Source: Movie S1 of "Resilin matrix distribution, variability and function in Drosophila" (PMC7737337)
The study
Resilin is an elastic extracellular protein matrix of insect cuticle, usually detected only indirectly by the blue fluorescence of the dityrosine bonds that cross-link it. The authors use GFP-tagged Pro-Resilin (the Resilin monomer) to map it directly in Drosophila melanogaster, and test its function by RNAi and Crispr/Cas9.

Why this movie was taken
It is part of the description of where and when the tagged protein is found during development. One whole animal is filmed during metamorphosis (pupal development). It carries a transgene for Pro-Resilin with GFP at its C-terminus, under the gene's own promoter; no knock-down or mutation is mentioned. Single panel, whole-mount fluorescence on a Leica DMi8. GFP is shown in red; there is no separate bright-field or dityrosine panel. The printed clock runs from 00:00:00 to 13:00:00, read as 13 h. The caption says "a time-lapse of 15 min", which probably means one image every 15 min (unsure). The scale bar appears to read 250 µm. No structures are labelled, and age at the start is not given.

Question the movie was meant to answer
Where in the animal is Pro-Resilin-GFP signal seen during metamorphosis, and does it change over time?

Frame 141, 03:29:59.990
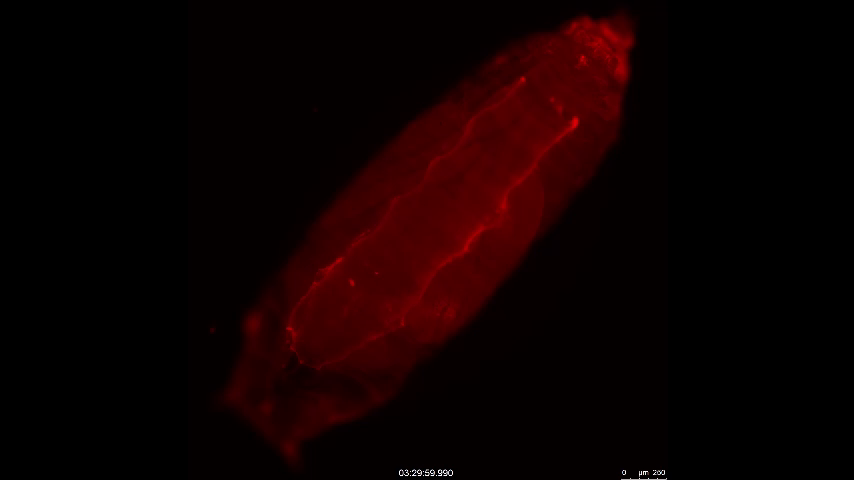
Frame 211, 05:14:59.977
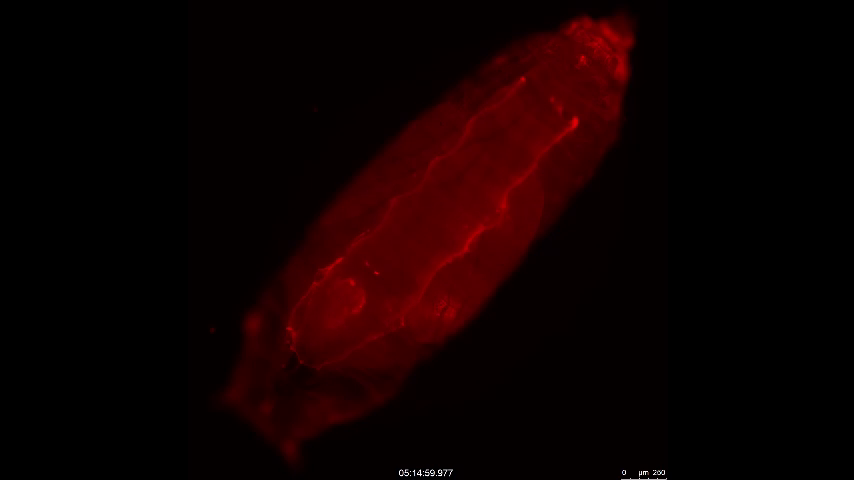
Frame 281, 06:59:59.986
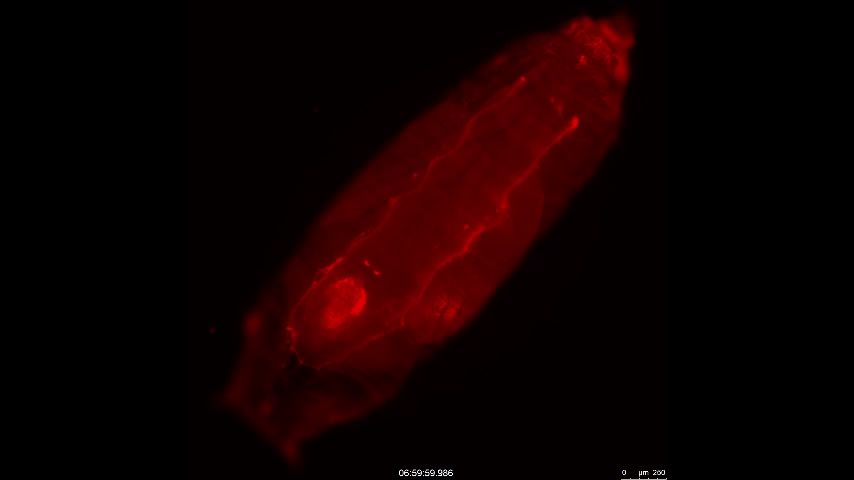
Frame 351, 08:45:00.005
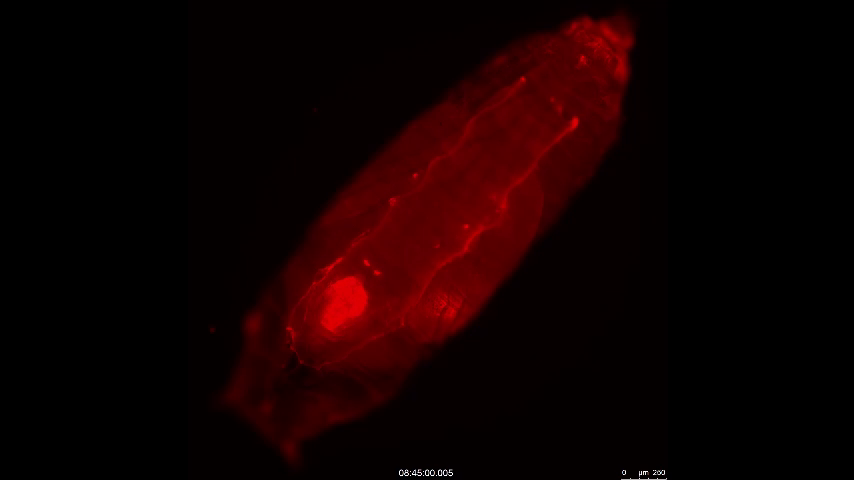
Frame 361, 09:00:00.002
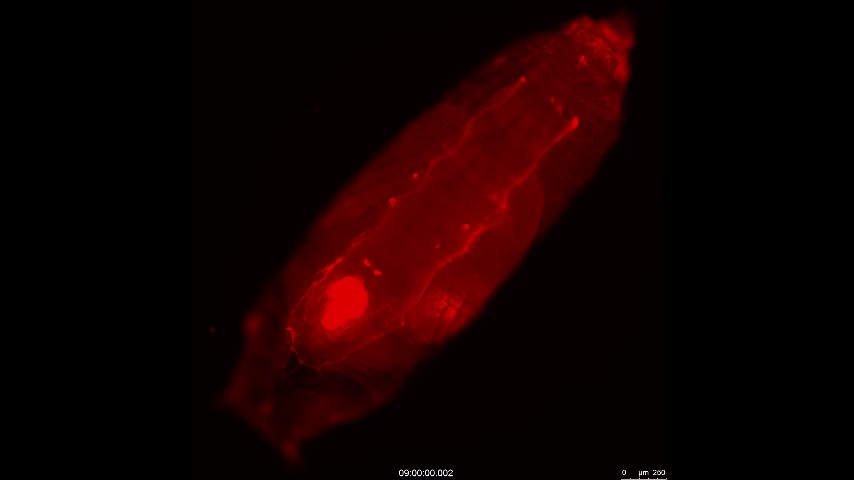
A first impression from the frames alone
Pro-Resilin-GFP switches on abruptly in one bounded frontal patch, rim before interior, and passes from barely visible to saturation in about 5 h. Seen: a diffuse rise starts at about 3 h. A beaded rim is clear by about 4 h 45 min to 5 h 15 min, the interior catches up by about 8 h, and the core is saturated by 9 h, all without displacement. The flank patches only about double over 13 h, so the kinetics differ strongly between sites in one animal. Inference: this patch of epidermis has a steep, late promoter switch, possibly starting in marginal cells. Clypeus, cibarium, proboscis or another flexible head cuticle are candidates, none proven. A curved sheet seen edge-on would also give a bright rim. The background does not describe this order or speed.

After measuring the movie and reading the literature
Fly mouthpart elastic protein builds up within hours
In one filmed fly pupa, tagged elastic protein in the probable future feeding pump rises from barely detectable to camera-saturating in about six hours, and the apparent "edge first" order comes from the edge being brighter, not measurably earlier.

What could not be tested comes first: there is no untagged pupa, no second tagged pupa and no optical section. Everything below is one animal, and the other movie opened is a white-light adult.

As adult cuticle forms in the pupa, elastic Resilin is laid down in joints and mouthparts. In this movie a frontal midline patch of tagged Pro-Resilin goes from near-invisible at 3.0-3.5 h to the display ceiling at 7-9 h. This is real brightening in place: drift is at most 0.05 px, and the tail changes 1.03-fold while the patch gains at least 3.2-fold. Small frame-wide steps at 7-8 h and 10-10.5 h show that the display is not perfectly constant.

The proposed 'rim before interior' order is not supported. The early bright feature is a single crescent, and interior signal is already there with it. I compared both edges with the middle in nine sections. A fixed brightness ratio beat a pure delay in 15 of 18 comparisons; the other three had ratios near 1, where the test says little. With delay left free, all 18 leads lay between -0.15 and +0.05 h, inside the 0.25 h sampling, and artificial leads of 0.5 and 1 h were recovered. Two measurements point the other way: the brightest edge/middle ratio drifts from about 1.5 to 2.1, and that edge crosses the lowest threshold about 0.3 h early. A brief early lead on one side is therefore not excluded.

The organ is inferred, but well. Fig. 1a labels the same pupal layout cibarium, labellum and trochanters, and the adult cibarium has two bright side bands with a dark middle, so brighter margins are expected from its shape. Body roll would explain the one-sidedness, but I did not measure it.

Sites may be staggered: two of two labellar dots begin at 2-3 h and six of six thoracic dots later, at 3.75-4.75 h raw. Depth, brightness and display steps could contribute, and the flank's place in the order depends on the baseline chosen.

A promoter switch is untested. A fusion protein reports accumulation, which transcription, translation, secretion and GFP maturation all shape.

The paper already says that expression is confined to metamorphosis and that the proboscis holds a large area of signal, supported by qPCR. I found no curve or order of onset in the text, figures and supplements that I opened, and no such time course in the literature searched. What remains is a modest detail: a roughly six-hour build-up in the probable feeding pump of one fly.

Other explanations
Activation starting in marginal cells, more than about 0.25 h ahead: about 5%. For: brightest edge/middle ratio 1.5 to 2.1 and a 0.3 h earlier threshold. Against: 18 of 18 free-fit leads at most 0.05 h.
A shorter or very early one-sided lead: about 15%, below what 15-min sampling and faint compressed frames can resolve.
Non-GFP brightening (autofluorescence, dityrosine, tanning): about 3%. For: no untagged control. Against: GFP filters; match to GFP maps in Figs 1a, 1c, 2A.
Gain, focus or an organ moving into view: about 4%. For: shared small steps at 7-8 h and 10-10.5 h. Against: tail 1.03x, no drift, patch starts at 3 h.
Another flexible head cuticle (clypeus, labrum): about 8%. Against: the Fig. 1a label.
Promoter switch versus later maturation or secretion: undecided.
(Rivals overlap; figures do not sum to 100.)

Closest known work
Nearest: PMC7737337 (opened), the source. Same animal and movie; names the organ and says expression begins in pupae. Left as new: the build-up time in one animal and absence of a resolvable edge lead.
PMC9539844 (passages opened): dityrosine in adult cibarium and labellum of three Drosophila species; no pupal time course in the passages.
PMC10532044 (passages opened): honey bee resilin transcript highest in pupae, low after emergence; no live imaging in the passages.
PMC13310938 (passages opened): Drosophila leg resilin mechanics; no pupal timing in the passages.
PMC4805545 (opened by word search): tagged-gene library; no resilin hit.
PMC3343089 (abstract only): beetle cuticle-protein transcripts surge at the pharate adult stage.

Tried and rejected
Global gain or focus drift. Closed early rim: one crescent instead. Edge lead: rejected above about 0.25 h by the 18-comparison fit with synthetic control. The mirror point in a check lay on the patch shoulder; its ratios (about 5) are not evidence. The pixelwise onset map in a check follows brightness and is not used. Local-ring subtraction inside the patch (interior 5.75 h) is meaningless because the ring lies in the patch. My earlier statement that the flank starts no later than the patch is withdrawn: it depends on the baseline.

